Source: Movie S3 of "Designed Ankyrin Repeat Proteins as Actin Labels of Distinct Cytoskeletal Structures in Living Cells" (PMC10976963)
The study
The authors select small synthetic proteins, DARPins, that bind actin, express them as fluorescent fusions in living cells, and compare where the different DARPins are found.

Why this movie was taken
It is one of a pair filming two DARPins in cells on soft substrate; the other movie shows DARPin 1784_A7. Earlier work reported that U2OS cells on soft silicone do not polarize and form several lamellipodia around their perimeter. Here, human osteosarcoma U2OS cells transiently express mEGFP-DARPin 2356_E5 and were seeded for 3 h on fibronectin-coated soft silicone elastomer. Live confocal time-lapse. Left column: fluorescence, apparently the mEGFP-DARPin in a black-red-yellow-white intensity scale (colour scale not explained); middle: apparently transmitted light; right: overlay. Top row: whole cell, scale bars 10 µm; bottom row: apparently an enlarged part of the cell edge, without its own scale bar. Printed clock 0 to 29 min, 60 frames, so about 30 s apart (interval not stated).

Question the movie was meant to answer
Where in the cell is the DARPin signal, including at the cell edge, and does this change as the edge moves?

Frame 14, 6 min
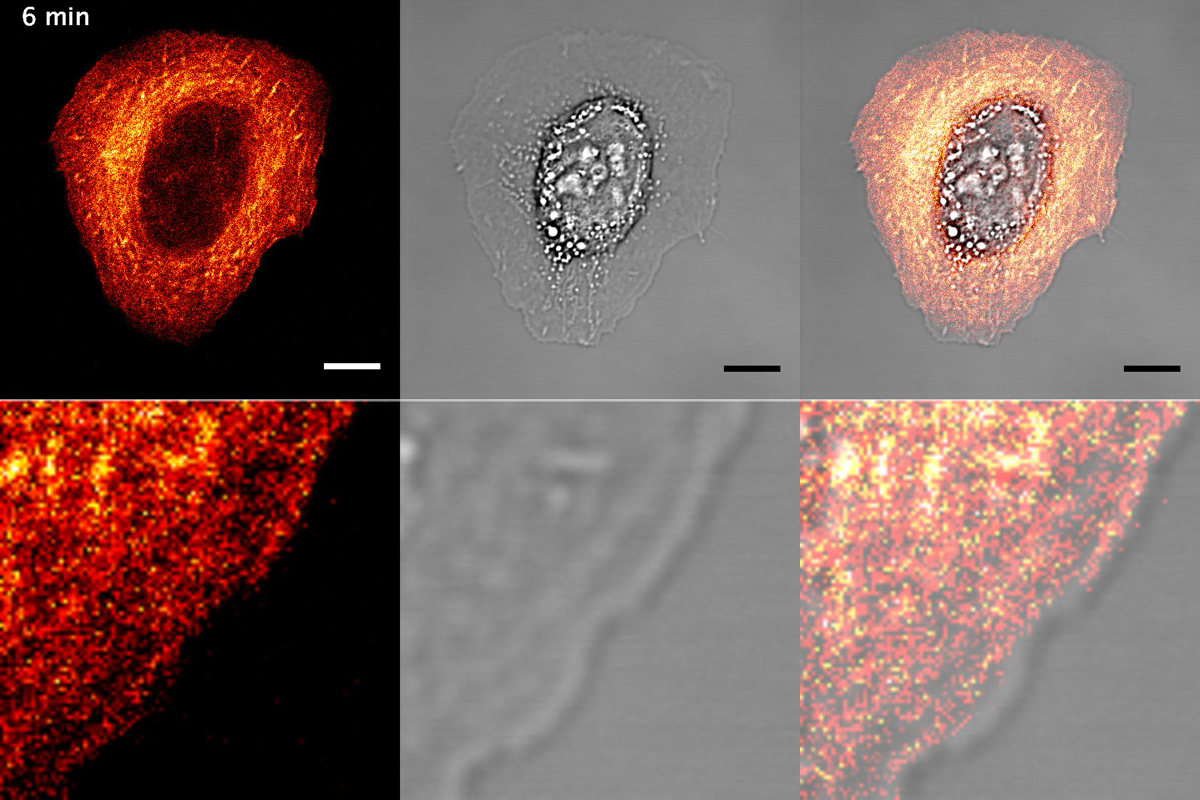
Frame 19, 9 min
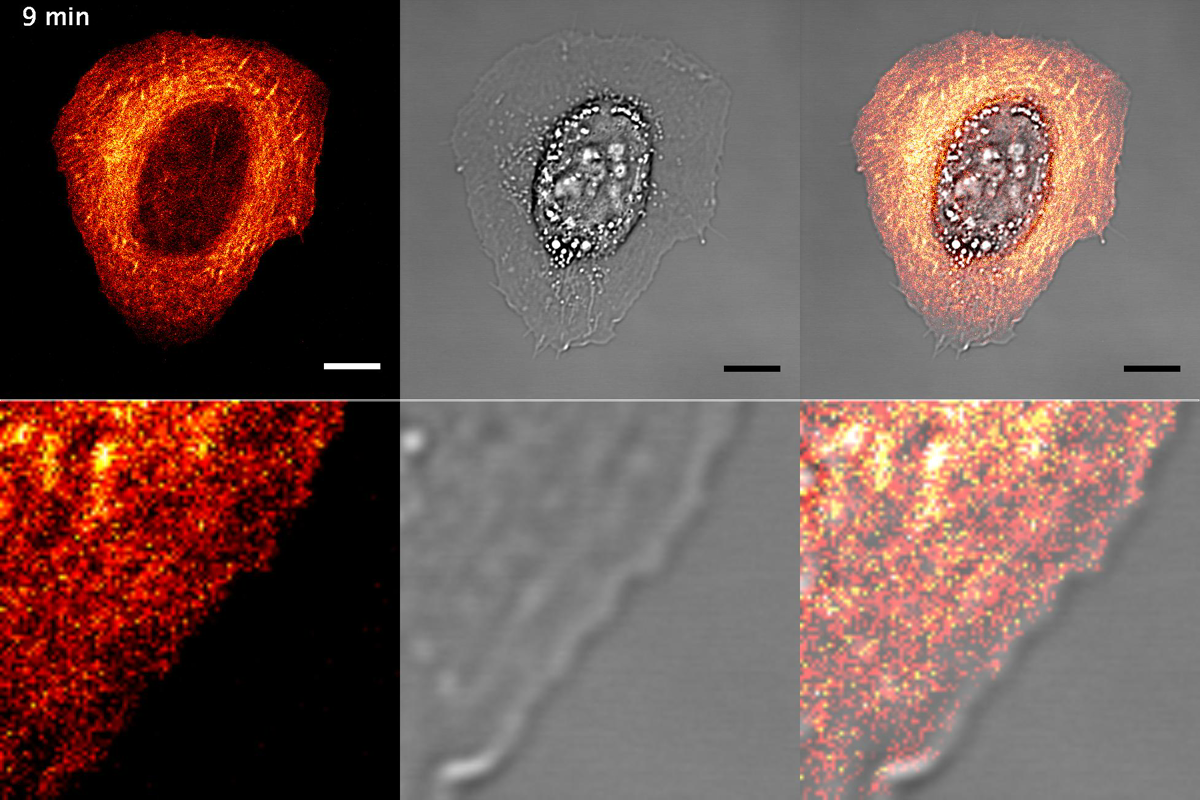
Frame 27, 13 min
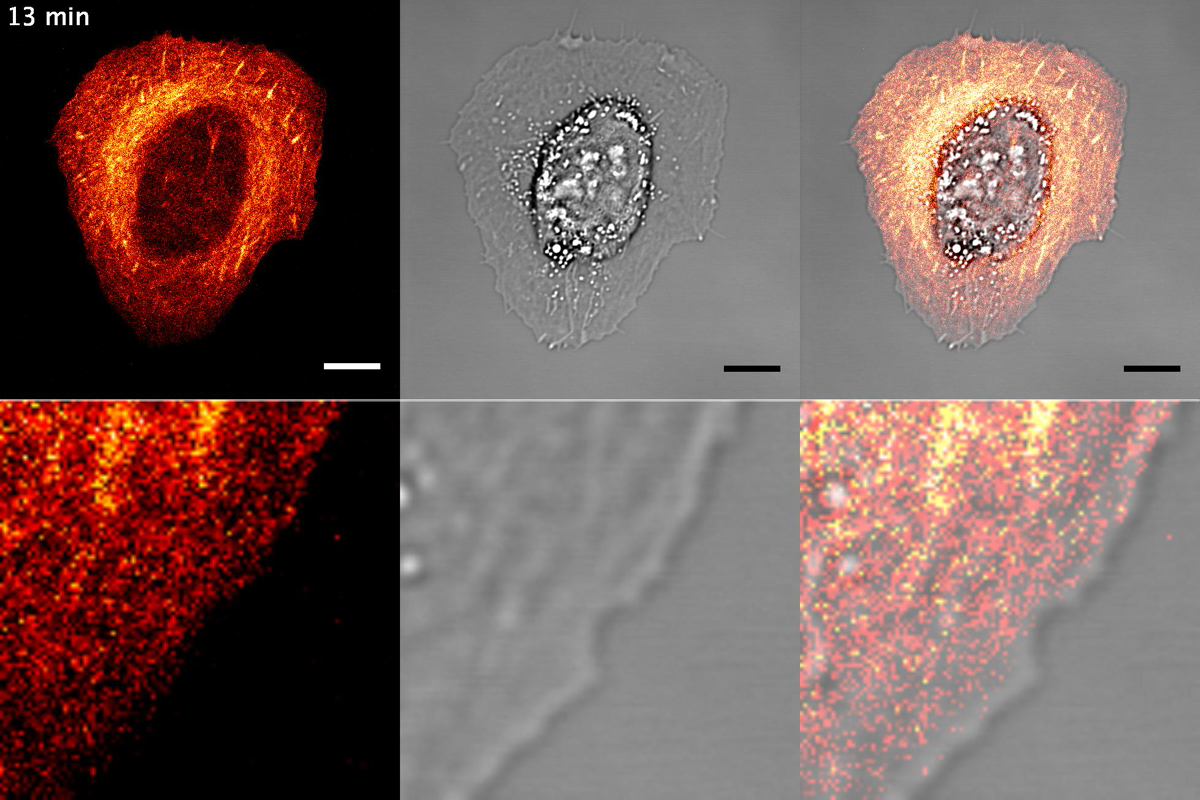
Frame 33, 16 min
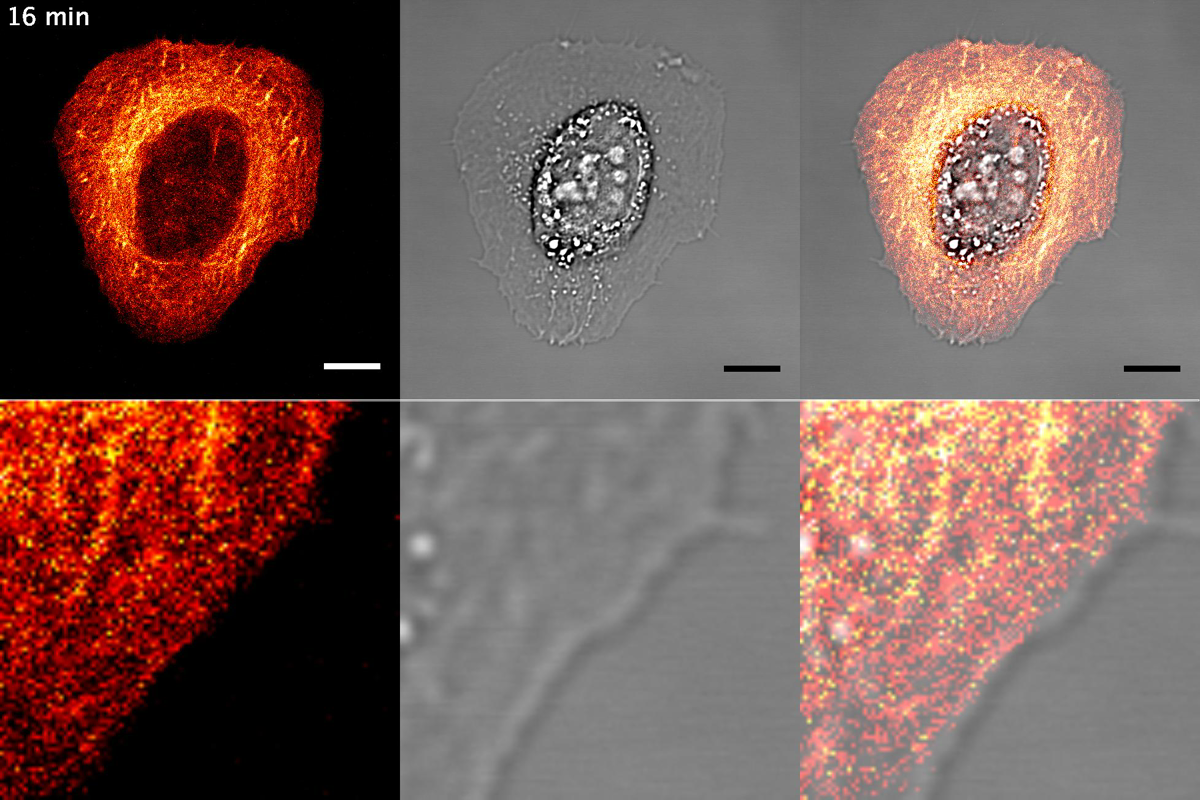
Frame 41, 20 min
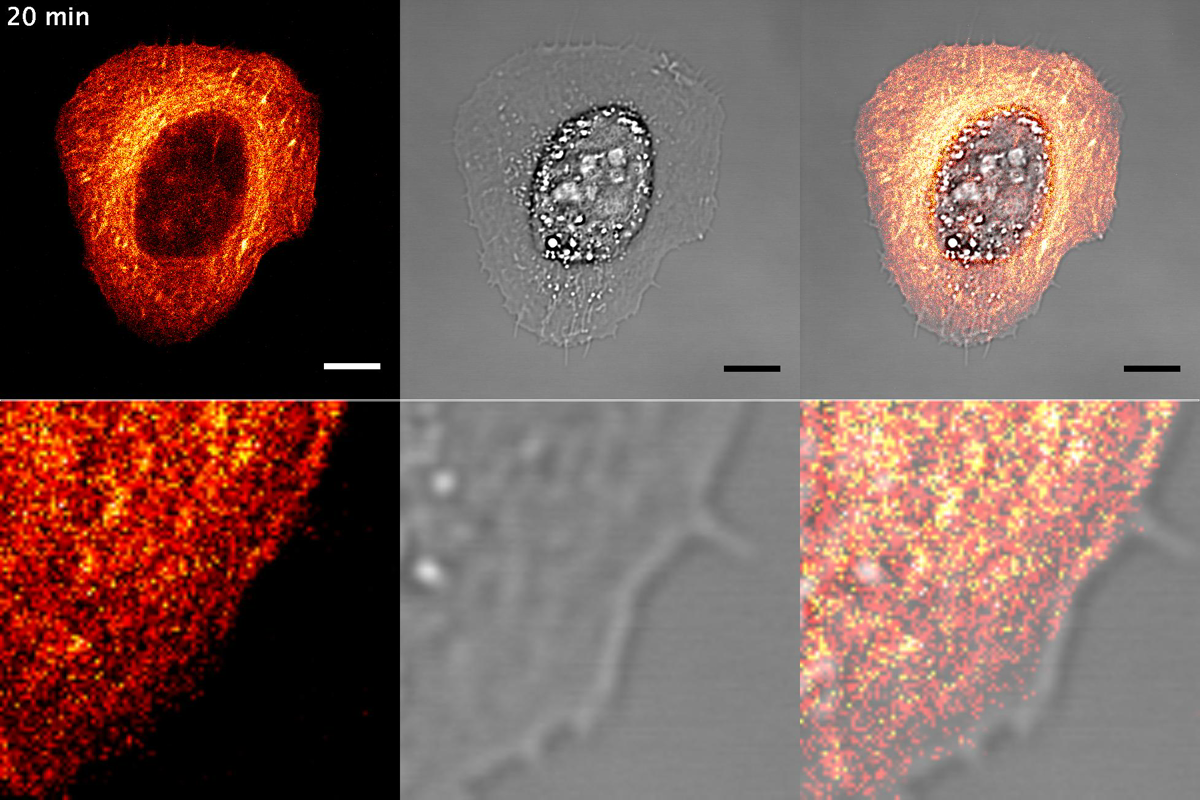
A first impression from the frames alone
Faint edge-parallel DARPin lines with a dimmer lane behind them may be actin arcs forming as the edge retracts. Frames: at about 4 to 5, 7 and 18 to 20 min a thin line of signal follows the drawn-back or slow margin, and in places the cytoplasm just behind it is dimmer. Thickness falling smoothly toward the edge would not give a rim brighter than the zone behind it, although a local fold could. Knowledge: in other spreading cells, lamellipodial actin is condensed into edge-parallel arcs during retraction phases and then moves inward. Inference: 2356_E5 may label these arcs at birth while ignoring the lamellipodium they come from. The signal is noisy and frames are 30 s apart, so inward travel of one line was not established.

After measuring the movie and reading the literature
Actin label forms edge line after margin retracts
In one filmed cell, an actin label that mostly misses the outermost actin briefly formed bright lines just inside the margin, and 22 of 29 of them came just after the margin had drawn back, but whether they are new actin bundles or folds of the edge is untested.

Three tests that arc birth needs cannot be run here: a myosin marker, a volume marker, and fast imaging of one line. The link that could be tested, rim to moving line, is weak: 7 of 29 rims were followed by an inward streak above their segment's 90th percentile, against about 3 expected and 1 of 29 with time reversed.

DARPin 2356_E5 is an actin label reported to mark stress fibres and lamella but not lamellipodia. The first reader saw faint edge-parallel lines in Movie S3 and proposed arcs forming as the edge retracts.

The lines are real. With edge and intensity taken from different pixels, a band 0.3-0.55 µm inside the edge was up to 1.8 times brighter than the zone behind; a simulated smooth edge reached at most 1.13. Lines are intermittent, lasting up to ten frames. The suggested preference for concave edges was not found.

Retraction comes first, on one of two edge measures. By transmitted light, 22 of 29 rims (13 of 17 in independent segments) followed retraction, against a base rate of 48%. Rims followed 21 of 55 clear retractions but 7 of 61 clear advances. Most retractions therefore gave no rim. By the fluorescence edge the result was weaker, 18 of 29, and near chance in independent segments, 9 of 17. Outside the inset, that edge drew back only after the rim. The movements are about one pixel, in one cell.

Labelled texture drifts inward at 0.32-0.37 µm/min, with an inward bias in 49 of 49 perimeter segments. Transmitted-light texture drifts more slowly, 0.22-0.24 µm/min.

Arc birth fits, at about 0.4. A ruffle falling back fits almost as well and would explain why the two edge measures disagree. A flow stall, which the paper's drug arrest suggests, is less likely: inward drift did not slow around rims, in a coarse test. A standing band behind the lamellipodium appears in Fig. S14 and is a further rival.

The paper shows 2356_E5 on arcs and in such a band as stills, but I found no description of intermittent rims or their timing. In the same cell line, lamellar actin is already said to arise partly from retracting protrusions, with bundles forming on retraction in a dynamin2-mutant setting. What is left as new is one cell with this probe and this timing. Two classic arc papers could not be opened.

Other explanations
(1) Ruffle or fold falling back, probe reporting thickness: about 0.35. For: TL and fluorescence residuals correlate in the same frame (0.29 at 2-px offset); a lifted TL edge that falls would also explain why the TL edge retracts while the fluorescence edge does not. Against: different drift speeds. Not excluded: no volume marker.
(2) Local flow stall letting the slow probe bind at the edge, as after JLY arrest: about 0.1. For: 2356_E5 lines the periphery after arrest. Against: inward shift around rims was not reduced (-1.38 px/frame; random times -1.52 ± 0.46; independent segments -1.54 and -1.39 ± 0.74), though this test is coarse and the zone starts 0.45 µm inside the edge.
(3) Standing band of 2356_E5 just behind the lamellipodium, as in Fig. S14, uncovered when the lamellipodium shrinks: about 0.1. For: Fig. S14 inset. Against: R comes and goes and the mean profile is nearly flat.
(4) Noise, alignment, display or focus: about 0.05. Against: split pixels, null, multi-frame runs, segment-specific timing. For: frame-mean R correlates with light level (0.41), mean fluorescence (-0.44) and a focus proxy (-0.36), so focus may modulate contrast.

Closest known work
Nearest opened: PMC3978067 (passages). Same cell line; states that lamellar actomyosin evolves in part from F-actin of retracting protrusions, and shows alpha-actinin cables forming from retracting lamellipodial protrusions and flowing rearward in cells expressing a dynamin2 mutant; arc kymographs with MLC2. Left as new here: only that a slowly exchanging synthetic probe shows intermittent edge-parallel rims after retraction in one unperturbed-by-drug cell on soft substrate; arc identity is not shown. PMC10976963 (source; passages): same probe labels arcs, flow mechanism; Fig. S14 band. PMC8553091 (passages): model of network compaction into arcs, stationary edge. PMC3718327 (passages): review, U2OS arcs assemble from bundles made at the lamellipodium. PMC3646481 (Burnette 2011) and PMC2063839 (Hotulainen 2006): could not be opened, so not compared. PMC2535565: abstract opening only.

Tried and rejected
Concave preference: not found. Alignment artefact: rejected. Flow stall at rims: no slowing found, coarse. Event-triggered average with independent random times: superseded by joint time rotation, which made rim-to-streak borderline, and by per-event counts, 7 of 29. Fluorescence edge as timing measure: weaker and later (18 of 29; 9 of 17 independent); I prefer the TL edge because a bright rim itself biases a fluorescence contour, but the disagreement stands. TL search was confined to 6 px around the fluorescence edge, so it is not fully independent. Movie S2 as control: rim nearly continuous, event test invalid; 35 (lag 1) and 29 (lag 2) of 61 segments inward, no clear flow. S5: already arrested. Single-streak speeds: too scattered.

